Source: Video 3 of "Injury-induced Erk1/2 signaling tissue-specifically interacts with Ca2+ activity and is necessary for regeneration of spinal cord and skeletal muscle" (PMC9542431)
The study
The authors amputate tails of Xenopus laevis larvae and study calcium and Erk1/2 signalling during regeneration, using live imaging, inhibitors and gene knockdown.

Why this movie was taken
To record calcium activity in a living control larva after tail amputation. GCaMP6s is a calcium sensor (green, brighter when calcium rises). The caption for this file says a stage-42 larva with GCaMP6s only in the spinal cord (grafted neural plate), filmed 10 to 13 min after amputation, just anterior to the cut, at 40x; scale bar 50 µm. Unsure: the wide, diffuse green field looks more like the paper's other recordings, of larvae expressing GCaMP6s globally, filmed at 25x on a fluorescent macroscope, either 10 to 13 min or 1 day after amputation at stage 39 (scale bar 100 µm). The tissue, stage, time after injury and scale are therefore not certain. All three were acquired at 0.5 Hz (one frame per 2 s), about 3 min in total, played at 40x speed. Single panel; the captions mention arrows at the amputation plane, not evident in the frames checked.

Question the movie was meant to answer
Is there calcium activity in the tail after amputation, and if so where and when?

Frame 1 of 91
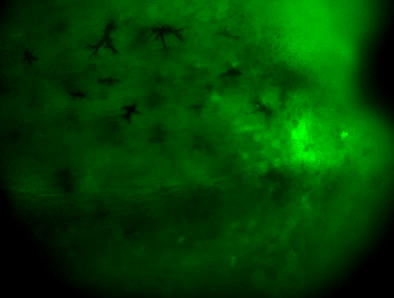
The amputated Xenopus tail stump is a layered organ in which epidermis and fin cover segmented muscle flanking the spinal cord and notochord. In resting cells, pumps keep cytosolic calcium low; entry through membrane channels or release from internal stores raises it, driving contraction in muscle and shaping signalling in neurons and progenitors. Wounding adds calcium influx through torn membranes and, in other tissues, ATP released from damaged cells. The experiment asks whether calcium activity follows the cut, where and when, with GCaMP6s brightening as calcium rises.

In this frame GCaMP6s signal is strongest toward the tail's free end, probably the stump: a compact patch glows intensely, with small rounded, cell-sized spots and a short streak, perhaps a muscle fibre, just anterior to it. Tissue farther from that end is dimmer and more even, consistent with low resting calcium. Branched melanophores stay dark because their pigment blocks light, so they say nothing about calcium. Signal spread across the tail's width fits global expression better than a sensor confined to the spinal cord.

The bright patch may be wounded cells holding high calcium, but thicker tissue, more sensor or autofluorescence could look alike; only changes over time can tell.

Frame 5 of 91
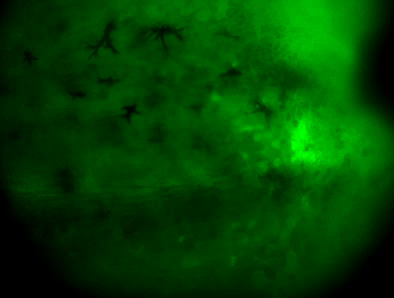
A single cell near the stump's free end is bringing its calcium back down. Its cell-sized GCaMP6s spot, distal to the bright patch, has lost about half its excess signal by 4 s and is only faintly above background at 8 s. Nearby tissue texture stays put and in focus, so calcium clearance fits better than drift. Pumps probably return calcium to the ER or push it out of the cell, and the sensor's slow unbinding may lengthen the fade. The rise came before the recording began, so its trigger is unknown.

A second small cell, just beyond the patch's lower border, switches on at 2 s, still holds about two thirds of its rise at 4 s and is nearly back by 8 s. A rounded cell well anterior, beside a melanophore, stays bright throughout. Neighbours of these cells do not brighten in turn, which suggests isolated cell events, not a spreading wave.

The patch itself is changing: cells along its anterior flank, mainly toward the lower end, brighten by about a tenth within 4 to 6 s. The whole field gains only about 3%, probably from illumination or scatter, so the flank's gain is mostly a local calcium rise. The rounded spots and streak follow the field, so their brightness may reflect sensor amount, thickness or autofluorescence.

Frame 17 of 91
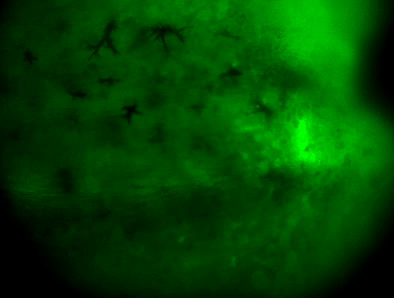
Different parts of the intense patch are moving in opposite directions. Cells low on its anterior flank lose calcium from 8 to about 28 s; cells higher on the same flank first brighten at 12 s, hold for about 10 s, then dim. Meanwhile the middle of the patch gains signal from about 24 s, so by 32 s the brightest area has shifted off the flank and slightly grown. Tissue shift or uniform bleaching would not dim one side while raising the other, so the flank cells probably carried raised calcium that pumps are now clearing, while influx or release has the upper hand in the core. Sensor amount, thickness or autofluorescence may still add to the steady part of the glow.

Single cells also act on their own. The rounded cell well anterior, beside a melanophore, peaks at 8 s and clears slowly, keeping more than half its signal at 12 s and about a third at 32 s. A small cell far out in the fin below the patch flashes at 24 s and is back near baseline by about 32 s. Just below the patch, a small elongated cell brightens at 26 to 28 s and is weaker by 32 s. None recruits its neighbours visibly, so local signalling fits better than a wave, although 2 s sampling could miss fast spread.

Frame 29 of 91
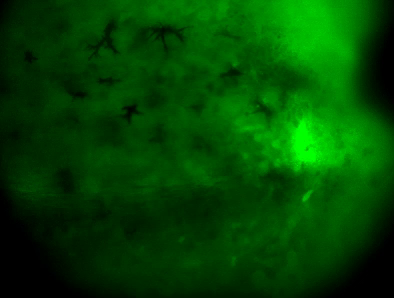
Cells in the intense patch are raising calcium in two stages. Between 32 and 40 s the GCaMP6s-bright core broadens as its lower end and anterior flank brighten again; it then levels off until about 54 s. In the last 2 s a faster rise begins on the core's distal side, and the bright area is now its largest so far. Rounded neighbours and melanophores stay in place with little brightness change, so a local calcium rise fits better than drift or a change in illumination. Influx or store release is probably outpacing clearance across the patch, although sensor amount or thickness may still add to its steady brightness.

Just below the patch, a spindle-shaped cell brightens from about 40 s, climbs faster after 46 s and is brightest at 54 to 56 s, a slower build than the single-cell flashes. It lies where the elongated cell brightened near 26 to 28 s, so one cell, perhaps fin mesenchyme, is probably firing repeatedly. Its rise overlaps the patch's, but no signal visibly travels between them; a shared trigger remains a guess.

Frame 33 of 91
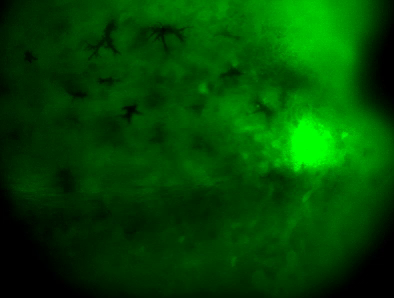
Cells on the distal side of the intense patch are joining its calcium rise, and calcium there is climbing faster than before. The rise reaches successive zones from the core outward between 56 and 62 s; then the outer margin, on the anterior as well as the distal side, jumps almost together by 64 s. Calcium may be passing between neighbours, as it does through gap junctions in wounded Drosophila epidermis (PMC3629559). The final joint jump fits a near-simultaneous rise, or light scattered from the saturated core, as well as it fits spread.

Three smaller sites switch on in the same 2 s step, at 58 s: a cell just distal to the patch, which stays bright to 64 s; a cell well anterior among the melanophores, which dips and brightens again; and the patch's lower anterior corner. A fourth, within the patch's distal flank, follows at 62 s. The tissue between the two outlying cells and the patch does not light up in sequence, so no wave links them visibly. Their shared timing could be a common trigger or chance, and one coincidence cannot decide.

The spindle-shaped cell fades from about 58 s as the patch climbs, so clearance now outpaces entry there. These opposite courses weaken my guess of a shared trigger.

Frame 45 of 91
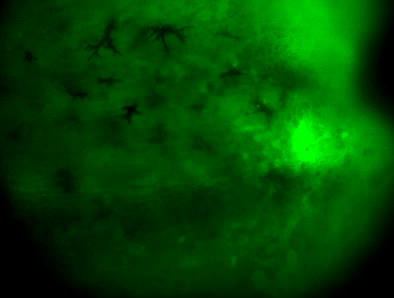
Cells in the intense patch complete their calcium rise and then bring calcium back down. The saturated GCaMP6s area still widens distally to about 68 s, then shrinks from about 72 s, and by 88 s it has halved: its distal half has dropped below saturation while a core along the anterior side stays bright. The last cells to join are thus among the first to recover, probably because they rose only modestly above the display limit or because influx there stopped sooner. With surrounding cells and melanophores in place, this reversal supports a real calcium transient, with pumps now outpacing entry or release. The small dark spot that lay in the core before the peak shows again from about 80 s, probably pigment or a sensor-poor structure that saturation had hidden.

The spindle-shaped cell is nearly at background by 80 s. The anterior cell among the melanophores holds a plateau to about 80 s and is at about half by 88 s. The cell just distal to the patch drops sharply near 74 s and is bright again by 82 s, and the cell within the patch's distal flank fades by about 80 s and brightens again by 88 s. These cells recover on separate schedules, as expected for local control.

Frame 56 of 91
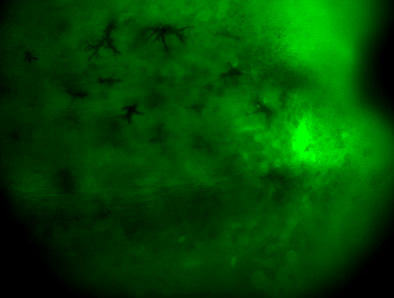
Cells in the intense patch keep clearing calcium, but slowly: between 88 and 110 s the saturated GCaMP6s core narrows step by step, mostly from its distal and lower sides, leaving a strip along the anterior side. Continuing leak or store release probably offsets much of the pumping, although saturation hides the true rate. The diffuse signal in the fin nearby does not fall in parallel, so bleaching or weaker illumination is an unlikely cause. The dark spot stays in place and becomes more distinct as saturation retreats, which supports a fixed pigmented or sensor-poor structure.

Two neighbouring cells on the distal side alternate. The cell just distal to the patch drops from about 92 s and is nearly silent at 96 to 98 s; meanwhile the cell within the patch's distal flank fires strongly from 94 to about 104 s. As the flank cell fades, the distal one returns, from 102 to 104 s. The two sit close together but do not share one time course. Below the patch, the spindle-shaped cell gives a small pulse at 100 to 106 s, and a small spot distal to it switches on at 104 s and has nearly cleared by 110 s. The anterior cell among the melanophores is back at background by about 104 s. The rounded cells and streak anterior to the patch hold nearly steady, so activity remains local, with no visible wave.

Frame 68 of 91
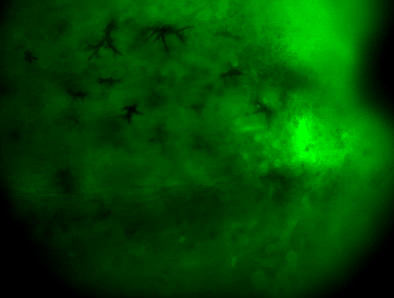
The cell just distal to the intense patch is firing repeatedly. Its GCaMP6s signal, already returning at 110 s, climbs unevenly to a peak at 118 s, nearly vanishes by 124 to 126 s, then returns more weakly at 130 s and is fading by 134 s. Cycles of store release and refilling, or intermittent influx through a damaged membrane, could produce this. Its lows, near 74, 97 and 125 s, are 23 to 28 s apart, but with extra dips between them they do not establish a rhythm.

The patch itself has stopped declining clearly: its anterior core stays saturated with only small fluctuations, including a brief rise low on its anterior flank at 112 to 114 s, so entry or release probably now balances clearance. The patch does not follow the distal cell's on-off pattern, supporting separate control.

Just beyond the patch's lower border, the small elongated cell that flashed at 2 s fires again, in a much longer event: it is bright from 112 to 128 s, flickers, and is low by 132 to 134 s. A faint, diffuse spot out toward the free end also brightens from 124 to 130 s. Tissue farther anterior shows no clear response, so activity remains concentrated near the presumed stump.

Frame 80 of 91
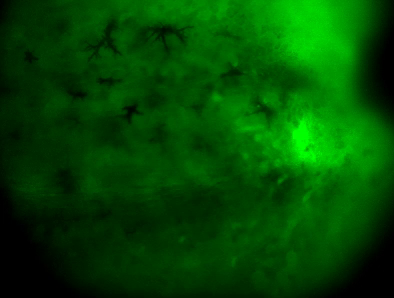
Elongated cells just below the intense patch are firing one after another, making this the most active group outside the patch. The cell at the patch's lower border, low at 134 s, is bright again by 138 s, dims only partly to 146 s, peaks once more at 148 to 150 s and has cleared by 156 s. The spindle-shaped cell, slightly farther from the patch, peaks at 152 s. A third cell, on the anterior side, switches on at 156 s. Their fixed positions and separate onsets fit individual calcium transients better than a moving cell. The order runs from distal to anterior, but a single sequence with seconds between cells does not show that one triggers the next. A shared wound signal such as ATP could make them all excitable; that is a guess.

Within the patch, subregions balance entry and clearance separately: the lower anterior flank brightens at 136 to 142 s and then dims, while the upper anterior flank rises at 152 to 156 s. Well anterior, the rounded cell beside a melanophore that was bright in the opening seconds switches on again from about 146 s and stays bright, so activity is not confined to the presumed stump edge. The distal repeat-firing cell goes silent by about 140 s and stays so, which argues against a fixed rhythm.

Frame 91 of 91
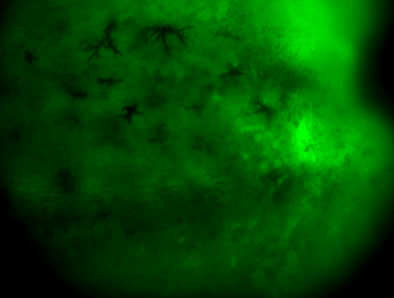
An elongated cell just below the intense patch, on its anterior side, keeps cycling its calcium. Its GCaMP6s signal is high at 158 s, falls to about half by 162 s, is strongest at 168 s, drops to about a quarter of that rise at 174 to 178 s and is climbing again at 180 s. Store release and refilling, or intermittent influx, could drive this. Because it stays in place, it is not a migrating cell. The spindle-shaped cell distal to it instead fades by about 166 s without a clear second transient, so the two are not locked together.

The rounded anterior cell dims to about half by 174 s, then brightens again by 178 s, so it too fluctuates without clearing. A small spot in the bright dorsal tissue near the free end, quiet until now, peaks at 170 s. Patch cells slowly lower their calcium again: the saturated core narrows and the dark spot stands out, but the core never clears.

Over these three minutes, the tail shows calcium activity that is local, repeated and mostly out of step, concentrated near the presumed stump, with no visible tissue-wide wave. The exception in timing is 58 s, when two separate cells switched on together during the patch's rise. Without a pre-injury or uninjured comparison, this movie cannot show that amputation caused the activity.

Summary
Cells in the tail hold cytosolic calcium low by pumping it out or into stores, so GCaMP6s brightens when influx or release outpaces clearance. Two kinds of activity appear here. A compact patch near the presumed stump makes one large, slow rise: its core begins to brighten from about 24 s, climbs steeply from 56 s, peaks at 68 s and is back near its earlier size by about 110 s. It then holds roughly steady and declines slowly from about 160 s without clearing. Smaller parts of its anterior flank rise and fall separately, at the start, near 112 s, at 136 to 142 s and at 152 to 156 s.

Single cells act faster and repeatedly. A cell distal to the patch clears its calcium in the first 8 s, is silent until 58 s, fires in bursts with lows near 74, 97 and 125 s, and is silent again after about 140 s. A second cell, within the patch's distal flank, fires near 62, 88 and 94 to 104 s. Elongated cells below the patch fire from 2 s on, most often after about 110 s. Two anterior cells are active, one at the start and again from about 146 s, the other from 58 to about 100 s. Melanophores and tissue texture hold nearly still, so these local changes probably reflect calcium, not movement. A gradual brightening of the whole field, about 13% over the movie, probably reflects illumination or scatter and is not counted as activity.

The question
The movie answers partly. Yes, there is calcium activity in the tail: the patch differs clearly between frames 17, 35 and 68, and the distal cell is bright in frames 1, 30 and 60 but not in frames 17 or 49. Where: mostly in the patch and nearby cells close to the presumed stump, with anterior events in frames 1–17, 30–50 and 74–91 and rare flashes in the fin (frame 13) and dorsal tissue (frame 86). When: throughout the three minutes, with the patch peaking around frames 33–37 and elongated-cell firing densest after frame 56. No tissue-wide wave is visible. In the paper's recording of another larva, 10 to 13 min after amputation, single cells also flash and the stump rim is bright, but the rim as a whole varies by only about 3%, so a large slow patch transient is not a feature of every stump. The movie cannot show that amputation caused the activity, because it has no uninjured comparison, and time after injury, cell types and cut position remain uncertain.

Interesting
1. Patch cells raise and lower calcium over about a minute, and the rise moves outward from the core before the outer margin jumps almost together. This could mean coupling through gap junctions or ATP. I am fairly sure of the rise and unsure of the spread, because the display saturates and light scatters. Unsaturated imaging with gap-junction blockers or apyrase would test it.

2. Elongated cells below the patch fire repeatedly but out of step: the spindle-shaped cell near 27, 55, 102 and 152 s, the one at the patch border at 2 s and from 112 to 152 s, and the most anterior at 156, 164 and 180 s. They could be fin mesenchyme, nerve processes or muscle using store release or repeated influx. I am fairly sure of the repeats and unsure of identity. Faster imaging with a cell-type marker, then store depletion (thapsigargin) or calcium-free medium, would separate these.

3. The distal cell and a far anterior cell switch on within the same 2 s, as the patch begins its fast rise, yet afterwards each keeps its own time course. This could be a shared trigger or chance, since many onsets occur in 91 frames. I am sure of the timing and unsure of its meaning. Longer recordings of cut and uncut tails, testing whether such pairs recur more often than shuffled onsets, would decide.

